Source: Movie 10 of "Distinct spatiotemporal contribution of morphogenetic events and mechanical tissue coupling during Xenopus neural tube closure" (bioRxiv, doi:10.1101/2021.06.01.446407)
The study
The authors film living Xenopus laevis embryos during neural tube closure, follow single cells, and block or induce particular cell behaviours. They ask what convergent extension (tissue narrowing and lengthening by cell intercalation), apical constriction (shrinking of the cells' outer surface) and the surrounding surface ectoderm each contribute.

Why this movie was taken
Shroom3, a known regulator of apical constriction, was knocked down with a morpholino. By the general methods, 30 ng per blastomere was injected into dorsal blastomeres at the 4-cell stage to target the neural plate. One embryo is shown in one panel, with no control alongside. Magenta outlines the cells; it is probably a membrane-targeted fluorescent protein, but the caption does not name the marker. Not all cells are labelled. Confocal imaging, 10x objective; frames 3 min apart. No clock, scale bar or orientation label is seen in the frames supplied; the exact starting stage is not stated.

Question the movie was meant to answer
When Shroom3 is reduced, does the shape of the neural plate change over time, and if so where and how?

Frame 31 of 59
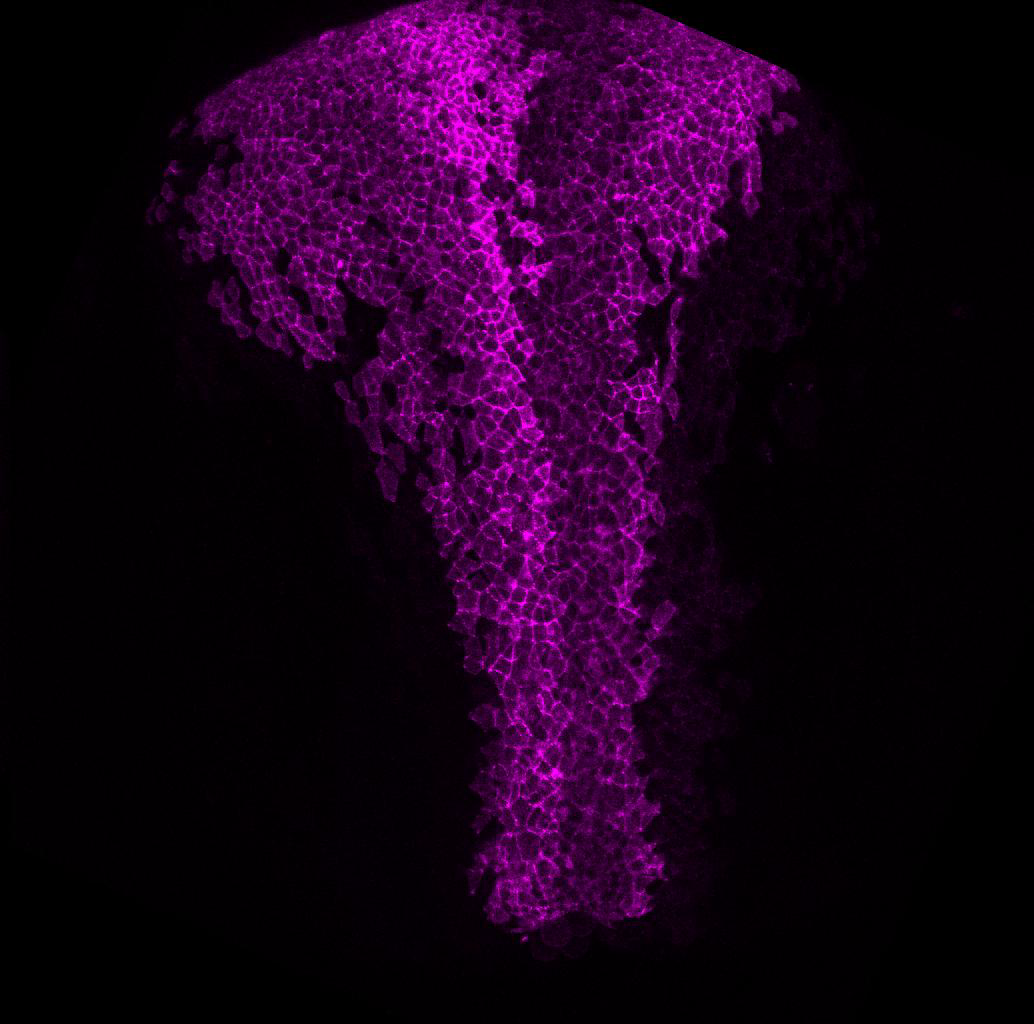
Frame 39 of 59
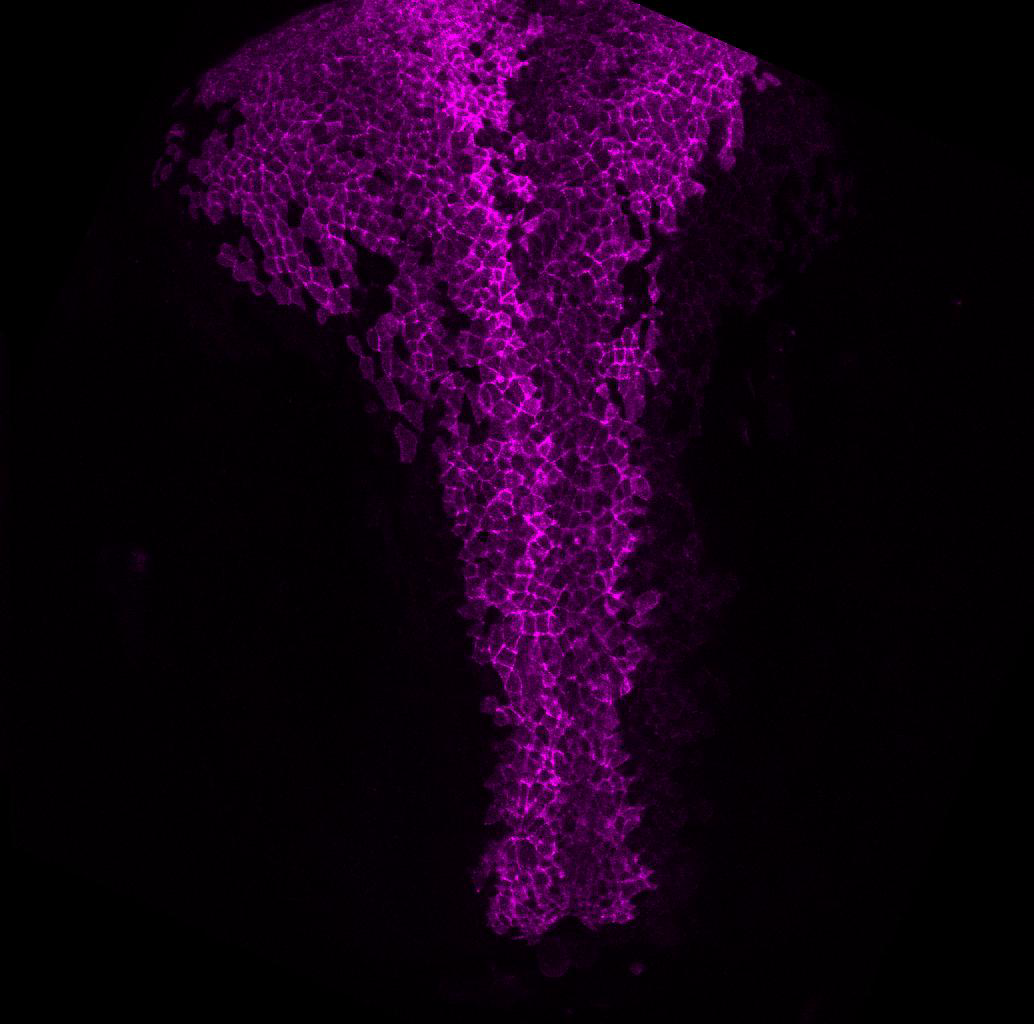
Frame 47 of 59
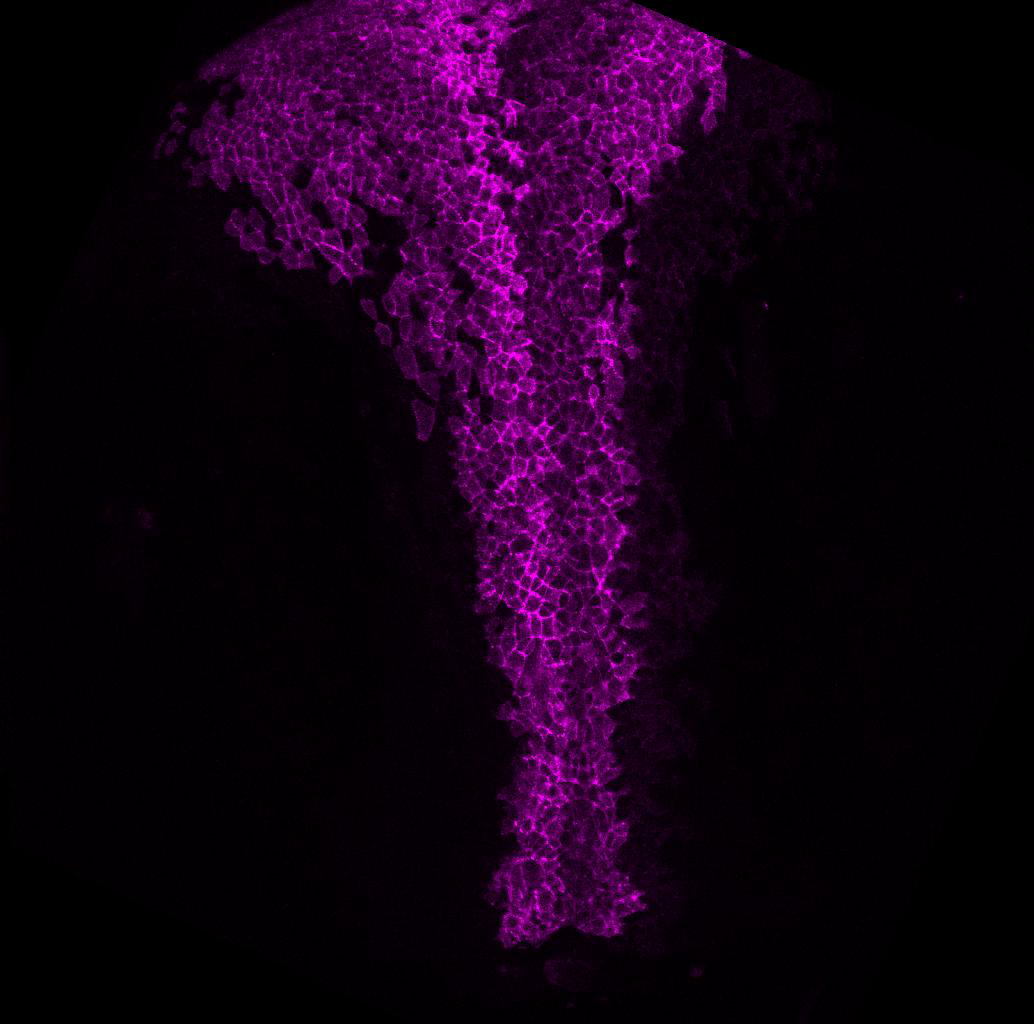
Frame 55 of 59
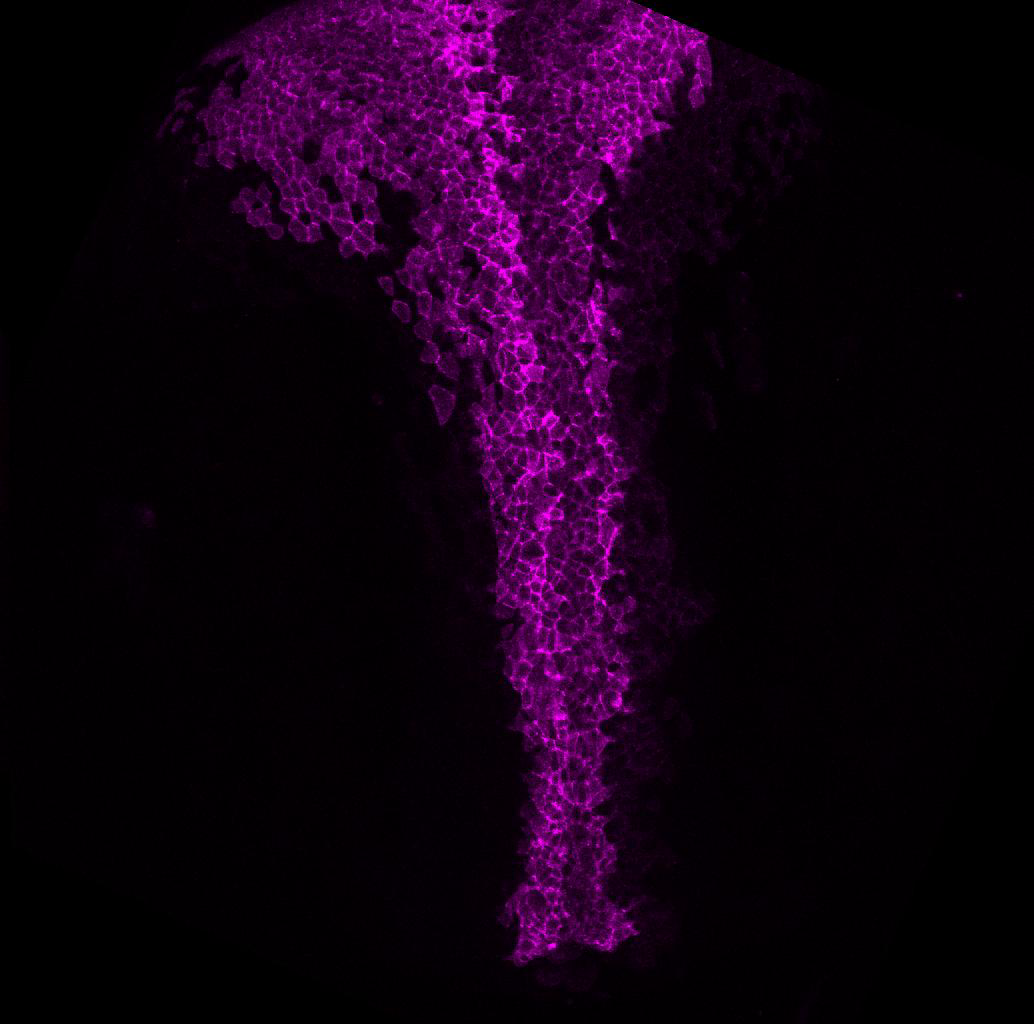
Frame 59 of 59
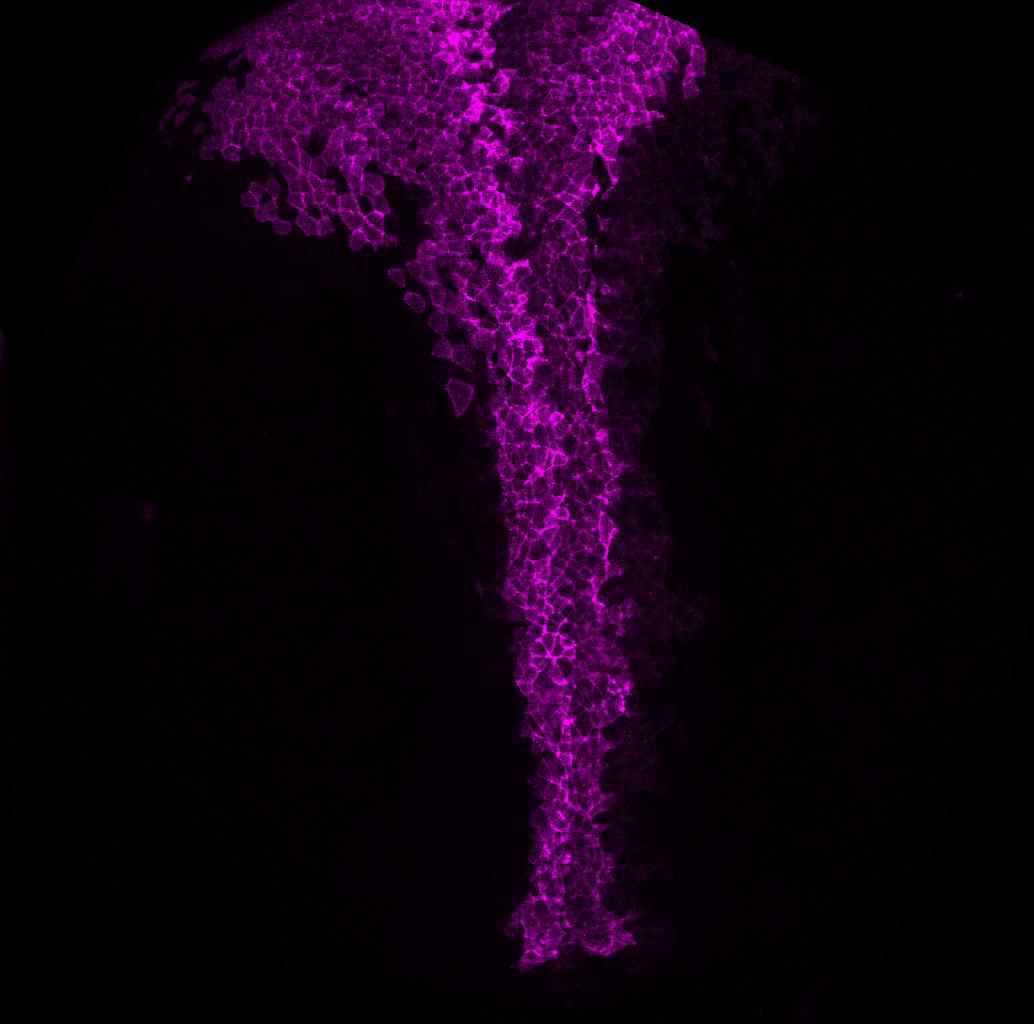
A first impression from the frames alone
Rear trunk converges without matching lengthening, so visible plate surface disappears. Seen: the rear trunk becomes a very thin strip by frames 55-59. The earlier notes measured about as much narrowing there as in the front trunk but little axial separation, so about 60% of projected area is lost, while the front trunk largely balances narrowing with lengthening. Established: pure convergent extension should roughly conserve area. Inference: a second process may work in the rear, such as residual or Shroom3-independent apical constriction, a midline groove, rolling of the margins out of view, or cells leaving the surface. A bright midline line in frames 55-59 fits a groove but does not prove one. If real, reduced Shroom3 would affect surface loss differently along the axis.

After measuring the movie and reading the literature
Rear neural plate seems to lose surface
In this one Shroom3-depleted frog embryo the rear of the neural plate narrows without lengthening much in the flattened picture, but it is seen steeply tilted at the embryo's edge, and how much of the surface loss is real cannot be settled without the original 3D stack.

Untested first: whether rear cells shrink, leave the surface or merely tilt out of view needs the z-stack, which is not in the file. One embryo was available.

When a sheet only intercalates, it should get longer by about as much as it gets narrower. The first reader noticed that the rear neural plate of this Shroom3 morphant seems to break that rule. I followed a material grid. From frame 31 to 59 the rear block shrinks to 0.55 of its width but reaches 1.07 of its length, so projected area is 0.59; the front narrows equally (0.57) yet lengthens to 1.31 (area 0.69), mid-trunk to 1.37 (0.77). Other windows, frame skipping and backward tracking agree. So the pattern exists in the projection in 2 of 5 blocks. But a 60% loss fits only the tail band (0.41), the front is not balanced either, and the decline is under way from frame 1.

The picture is a flat view of a ball. Faint background shows the posterior limb at about y 983-1009, and the plate ends near it. On a sphere of that outline the rear block's lower border tilts 50 to 57 degrees. With this model, late rear arc length is 1.20-1.28 and area 0.66-0.71, against 0.74-0.77 in front and mid trunk. That narrows the gap. Against this reading: with a stack-limited outline rear area is only 0.62-0.63; the tail stays at 0.42-0.55; and in frames 1-31 the correction hardly helps, with rear area 0.64-0.68 against 0.78-0.83. Tilt is thus a partial explanation.

A moderate trunk-wide loss is likely: 14 author-tracked cells in Movie 13, a zoom of this embryo, cover 0.81 of their area after 20 frames, although the four T1 cells rose to 1.17. Incomplete knockdown, other contractility or mild bending are inferred, untested causes.

Two controls (Movies 9 and 5) nearly conserve rear-trunk area early, then lose 33-47% late, while lengthening 1.15-1.28, consistent with the paper's two-phase account. Lengthening near the limb argues mildly against pure optics, but their tail ends are out of frame. The cell counter failed its synthetic control.

The preprint shows these stills and stresses prolonged convergent extension; I found no area balance in what I read. The published version says it plots morphant cell area, and Baldwin et al. compared anterior and posterior shroom3 loss by cell. Verdict: a true projected pattern, overstated and partly geometric; a tail-specific process is unproven.

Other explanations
1. Tissue passing over the limb, or leaving at the dorsal blastopore lip. For: loss is strongest next to the lip and runs from frame 1. Against: last-row tracking error 6 px, no depth or cell-fate data. About 35% as a contributor to the tail band.
2. Extra local apical constriction in the rear despite Shroom3 MO. For: front-rear gap survives curvature models in frames 1-31 and in the tail. Against or untested: no usable cell-size measure; the automatic counter failed its synthetic control (rear 66 cells at frame 31, 41-50 after synthetic shrink, 42 real). About 25%.
3. Midline groove or inrolled margins. For: narrowing exceeds lengthening in all blocks. Against: these hide width, while the front-rear difference lies in length. About 35% for the shared loss, 10% for the front-rear difference.
4. Less true extension near the blastopore, with cells staying at the surface: allowed by the low rear arc length but does not itself explain area loss. Not tested.
5. Cells delaminating: no evidence either way, 5%.
6. Tracking error: rejected for the rear block, possible in the last row.

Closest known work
Nearest: PMC9340557 (passages opened), the published version of this study. Same: Shroom3 morphants, prolonged CE, NP cell surface area over time. Differs: passages read give no tail-versus-trunk area balance.
PMC9010020 (passages opened; Baldwin et al. 2022). Same: anterior versus posterior plate, apical area per cell, shroom3 loss, milder posterior phenotype. Differs: X. tropicalis crispants, cell by cell; no tissue area balance at the tail found.
PMC3839891, PMC4365487, PMC10733383: abstracts only. Three searches in all.
Left as new: only the measured front-rear difference in area balance in one embryo, with cause unknown.

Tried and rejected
Automated apex counting and cell size: rejected, because a synthetic shrink with unchanged cell number gave the same fall. The first length measure in a check (summed row steps) was replaced by arc length between block ends; area values stand. Outline fits varied (R 433-487), so R and limb were varied. Only 14 hue-matched Movie 13 dots were used, as some colours were lost. Folded grid rows in the front of Movie 9 are not relied on.

